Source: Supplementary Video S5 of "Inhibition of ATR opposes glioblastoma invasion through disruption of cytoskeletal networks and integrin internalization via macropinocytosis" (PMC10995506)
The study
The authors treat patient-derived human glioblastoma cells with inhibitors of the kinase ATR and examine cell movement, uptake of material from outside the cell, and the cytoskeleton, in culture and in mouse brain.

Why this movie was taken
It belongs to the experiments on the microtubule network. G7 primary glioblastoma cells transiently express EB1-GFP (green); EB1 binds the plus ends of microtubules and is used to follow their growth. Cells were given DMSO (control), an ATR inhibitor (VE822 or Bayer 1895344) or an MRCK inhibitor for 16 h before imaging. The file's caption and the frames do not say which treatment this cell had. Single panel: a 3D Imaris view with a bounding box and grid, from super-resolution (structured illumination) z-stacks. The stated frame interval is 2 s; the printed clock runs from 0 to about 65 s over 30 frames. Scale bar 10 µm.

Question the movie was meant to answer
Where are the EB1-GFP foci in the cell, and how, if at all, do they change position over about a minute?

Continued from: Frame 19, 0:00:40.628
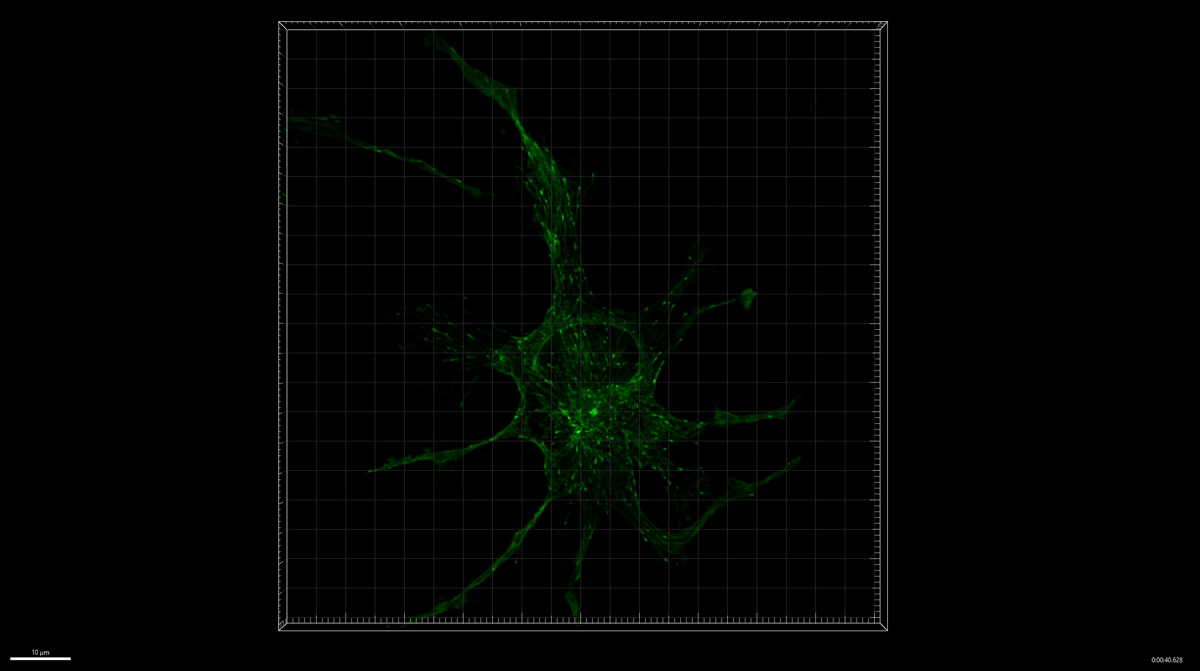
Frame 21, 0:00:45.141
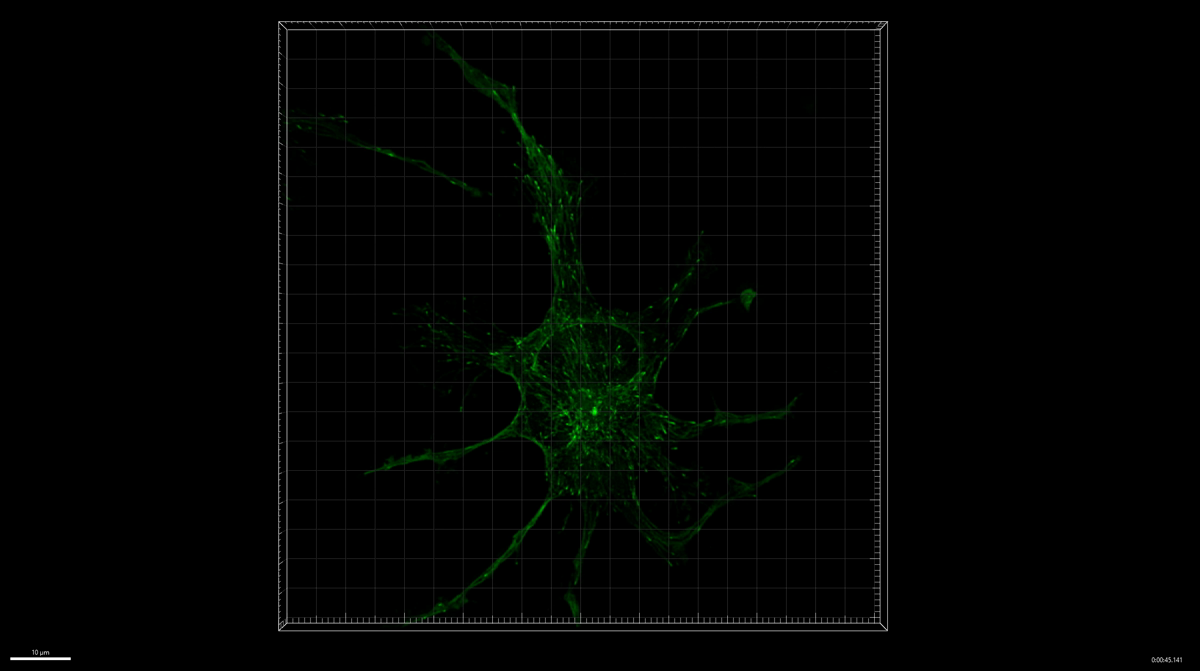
The cell has a file of growing ends moving up its upper-right branch: at least four EB1 comets lie along the axis, the farthest near the tip. They are not new starts. The outer comets advance by up to about 1.4 µm in this interval, and the ones behind them are the ends that were entering at the branch base some time ago, one of which has been travelling at about 0.26 µm/s for some 25 s. The earlier dimness near the tip was therefore a gap between arrivals. The branch does not clearly lengthen, again suggesting that arriving ends do not push it forward within seconds.

Elongated comets also become prominent between the steady focus and the base of the rightward process, moving outward, while the flank fan keeps smaller, dispersed ones. An EB1 spot appears at the curved process's tip.

At the rightward process tip an EB1 spot appears midway and the faint extension returns, so its brief shortening was followed by regrowth or was dim lattice. The cluster beside the steady focus weakens into streaks while the focus persists. The partner focus also stays in its place, so this cell may have one dominant and one minor convergence site.

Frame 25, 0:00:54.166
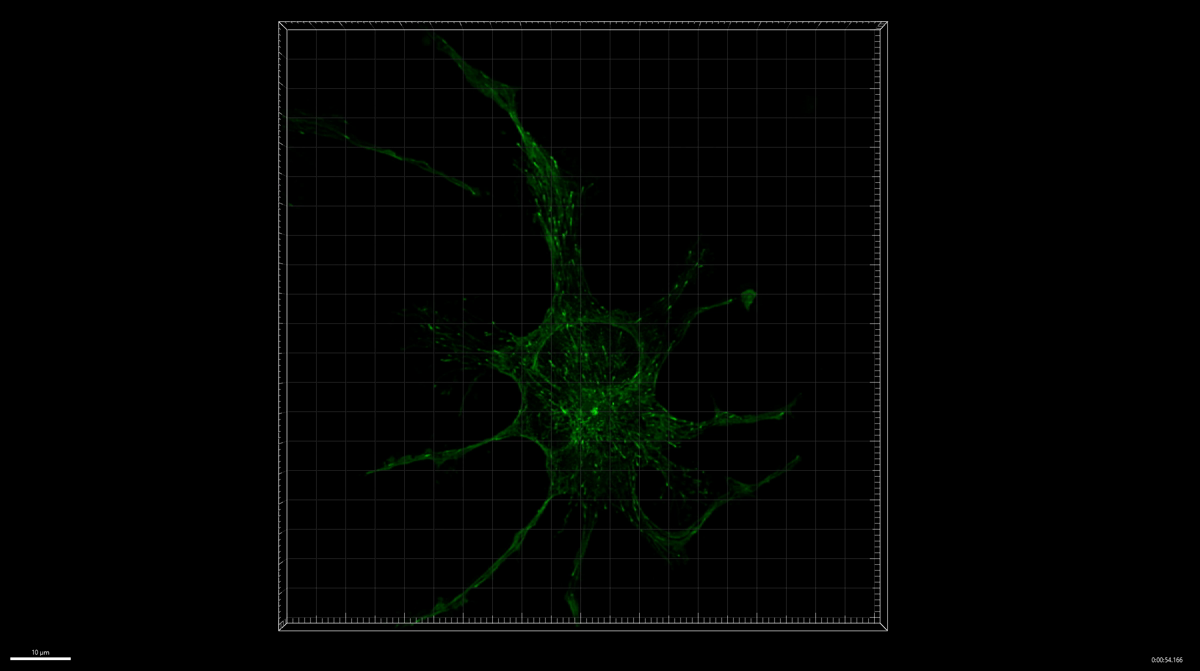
The cell keeps feeding growing ends into its outer regions, most clearly the thin sector between the steady focus and the curved process. EB1 comets there roughly double in number over these 9 s, moving away from the centre, so microtubules leaving the organising region have grown into it; the fastest covered about 2.6 µm. The flank fan also regains brighter comets toward its outer edge.

In the upper-right branch the farthest comet advances slowly, by 1-1.5 µm (about 0.2 µm/s), and then fades near the tip, as if growth slows when the end meets the margin. Others follow on parallel tracks, so the route stays in use without clear lengthening of the branch. An EB1 spot at the neighbouring process tip comes and goes, and comets advance along the narrow stalk toward it.

The separate process entering from the field edge has lost length: the labelled point at its end has moved back about 1.5 µm since the start and now dims sharply.

The steady focus again outlasts the changing comets. The bright spot about 5 µm away, on its flank-fan side, is the partner focus flaring again.

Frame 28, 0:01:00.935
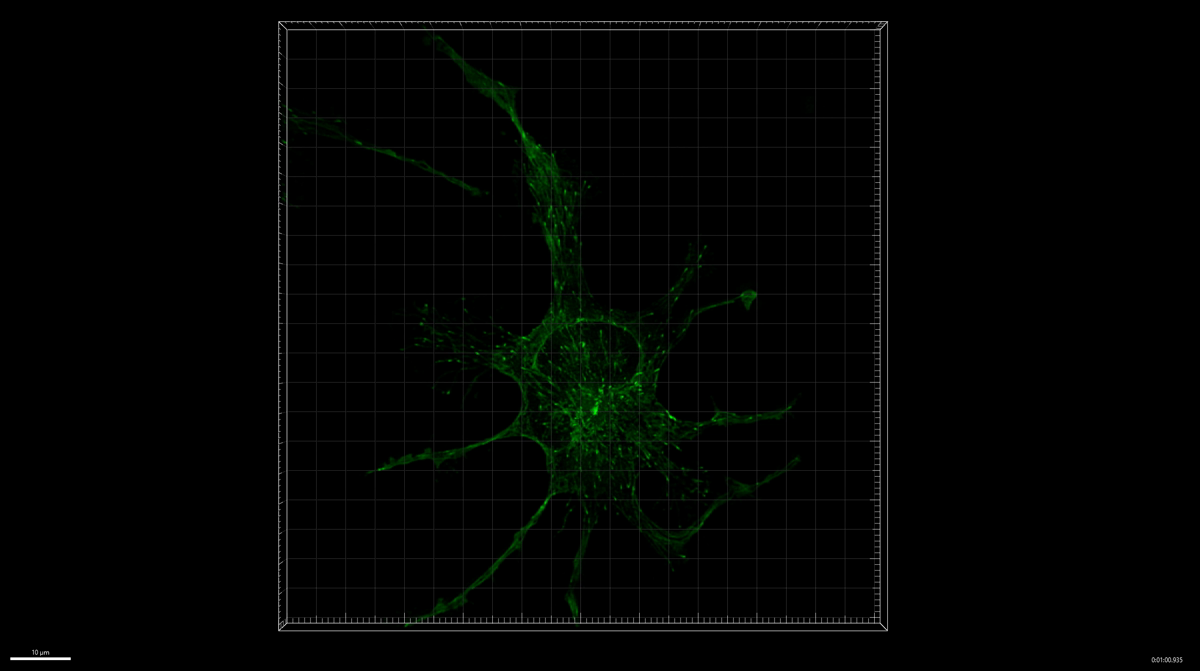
Growing ends now pass through the narrowest route in the cell: in the upper-right process EB1 comets leave the end of the slender stalk, cross the thin neck and meet the tip over about 7 s. Plus ends can therefore be delivered to a distal swelling along a very fine process, and the spots seen there earlier were probably such arrivals.

At the base of the rightward process, EB1 comets gather along the concave cell edge and stay there. The brightest moves toward the process by a little over 1 µm in the last 4.5 s, fitting outward polymerisation guided along the membrane, though neighbouring ends merging could contribute. Farther along that process EB1 spots keep advancing toward the tip, brightening and fading without retraction.

The flank fan holds more comets out to its margin, and the upper-right branch still carries comets near its tip without lengthening. Comets in the main process dim, another fluctuation of the kind that has reversed before.

The partner focus on the fan side dims and is now hard to separate from the streaks around it. The steady focus remains the brightest site, further supporting it as the dominant organising centre.

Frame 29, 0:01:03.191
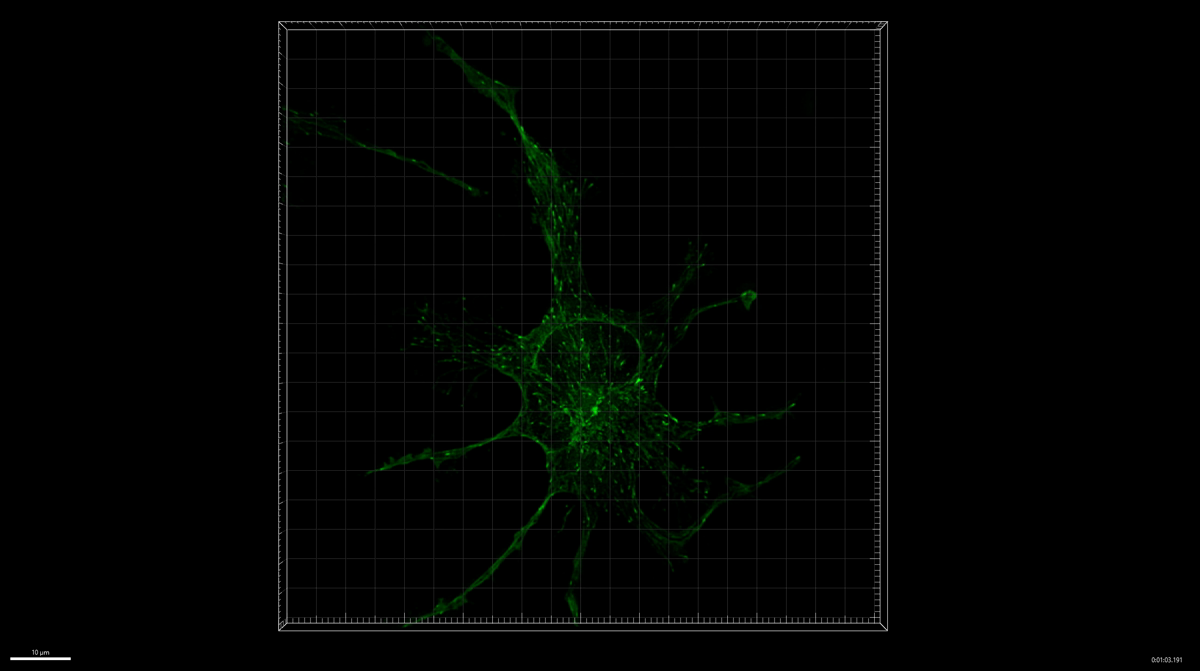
The cell keeps polymerising microtubules outward, with about 62 comets followed outward and 4 inward. At the concave base of the rightward process, the brightest EB1 comet advances another 0.7 µm or so toward the process (about 0.3 µm/s) while dimming. That continued displacement supports one end growing along the edge, although replacement by a neighbour remains possible. Farther out, EB1 spots line up along the same process, and the leading one, which has been travelling along it for more than 30 s, is now close to the tip; the curved process's tip brightens too. Neither process clearly lengthens.

Comets brighten again in the main process, so its recent dimming was another fluctuation. In the upper-right branch the outermost EB1 spot barely moves, as if that end is growing slowly or held near the tip. EB1 also brightens in the upper-right process tip, where comets have just arrived along the stalk.

The steady focus stays put, and the partner focus about 5 µm away on its fan side is distinct again in its usual place. A bright EB1 spot on the nuclear margin shifts by less than about 0.5 µm, unlike a freely advancing comet.

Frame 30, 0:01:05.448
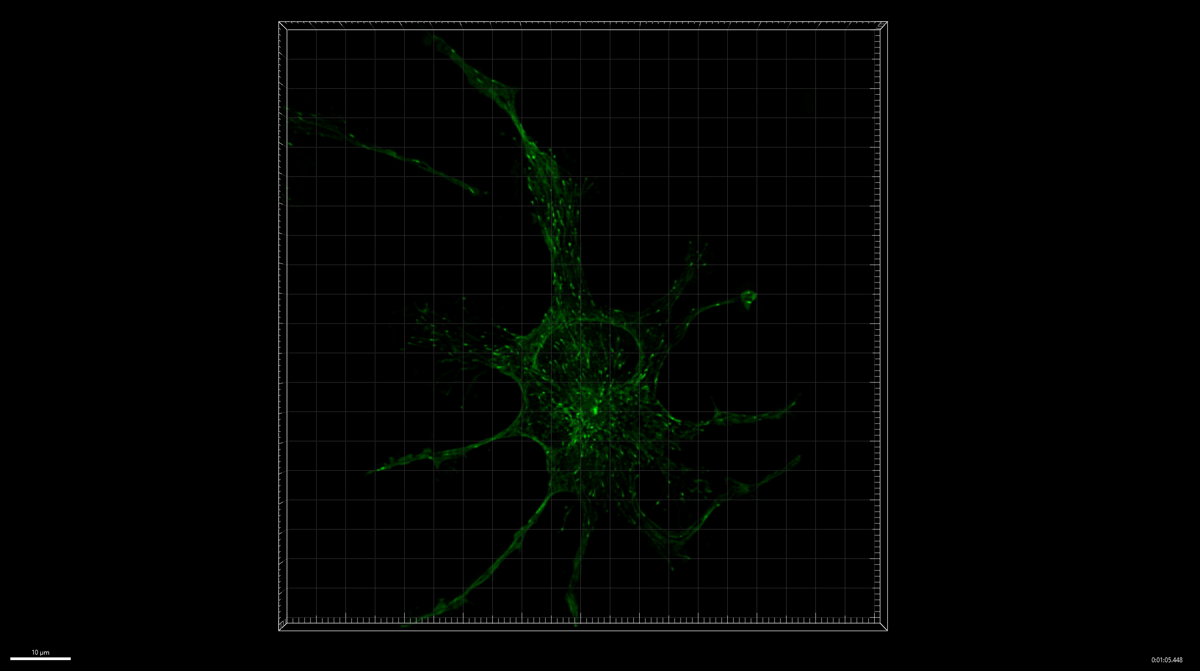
The growing ends keep moving outward on an unchanged scaffold. The EB1 spot on the nuclear margin breaks into several weaker ones, so it was probably ends briefly crowded against the nucleus. At the concave base of the rightward process EB1 forms a file along the edge, and its leading spot moves only about 0.4 µm, so that end is slowing. Spots farther along the process dim without retraction.

In the stalk of the upper-right process a comet that has been advancing along it for some 20 s brightens, and the tip shows several distinct EB1 spots at its margin: this narrow route keeps delivering growing ends. In the neighbouring branch the outermost spots stay dim and nearly stationary, fitting ends that have reached the tip and are stalling.

Over the whole minute, outward steps outnumber inward ones by more than ten to one, and individual ends grow for seconds to tens of seconds before they stop or fade. Their median speed falls by about a fifth, from 0.29 to 0.23 µm/s, although their number does not fall. The steady focus, the likely centrosome, and the main processes hold their positions. With the treatment unstated, none of this can be attributed to ATR or MRCK inhibition.

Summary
This glioblastoma cell keeps a stable radial microtubule array and grows its plus ends outward through it for the whole 65 s. From the first frames EB1 comets move away from the cell body into the main process, the flank fan and every slender process. About 450 followed comets run outward and about 26 inward, no more inward ones than chance mispairing gives. Their median speed is about 0.26 µm/s, faster than control U87 glioblastoma cells (about 0.12 µm/s, PMC4350359) and near HT-1080 cells (0.33 µm/s, PMC8606533). Single ends can be followed a long way: one covers 6 µm of the rightward process and reaches its tip by about 20 s, one enters the upper-right branch at 20 s and travels 7 µm by 47 s, and comets cross the neck of the upper-right process into its tip at 54-61 s. One end in the side spur grows 1.3 µm (23-29 s), stalls, and its filament shortens by about 1 µm by 34 s, probably a catastrophe. Sector-wide brightening repeatedly reverses without changing direction of growth. The main processes do not clearly extend or retract.

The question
The movie answers it well for location and direction. EB1 foci fill the cell body, main process and flank fan, and run in single files along slender processes to their tips. They move almost entirely outward, typically 0.5-0.8 µm between frames, and stop or fade near edges and tips. Two exceptions do not advance: the steady bright focus beside the probable nucleus, the likely centrosome, and a weaker partner 5 µm away. Pairing stays unreliable in the crowded centre, so speeds come mainly from the periphery and from comets slow enough to be linked. Because the treatment is unstated and there is no comparison cell, drug effects cannot be judged.

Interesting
1. Growth slows during imaging: median outward speed falls from 0.29 to 0.26 to 0.23 µm/s over successive thirds, in every sector, while the number of comets does not fall. I am fairly confident of the slowing, not of its cause; light dose or cooling could do it. Imaging at lower exposure, and starting a second series late on an unexposed cell, would tell.

2. The cell has two convergence sites, not one. The steady focus is the brightest in the cell body in all frames; the second, 5 µm away, flickers and weakens late but stays put. It could be a second centrosome, a Golgi site or crossing bundles. Confidence is good for its persistence, low for its identity; pericentrin, centrin and Golgi labels would decide. The probable nucleus lies between the steady focus and the main process, so if that process leads, the centrosome would sit behind the nucleus.

3. A separate process entering from the field edge carries comets toward its own tip (19 of 21 followed), which is toward this cell, so it almost certainly belongs to a neighbour. The labelled point at its end moves back about 1.5 µm over some 50 s and then fades, so its terminal filament shortens while still labelled and is not merely dimmed. Whether the membrane withdraws too needs a membrane marker and longer imaging.

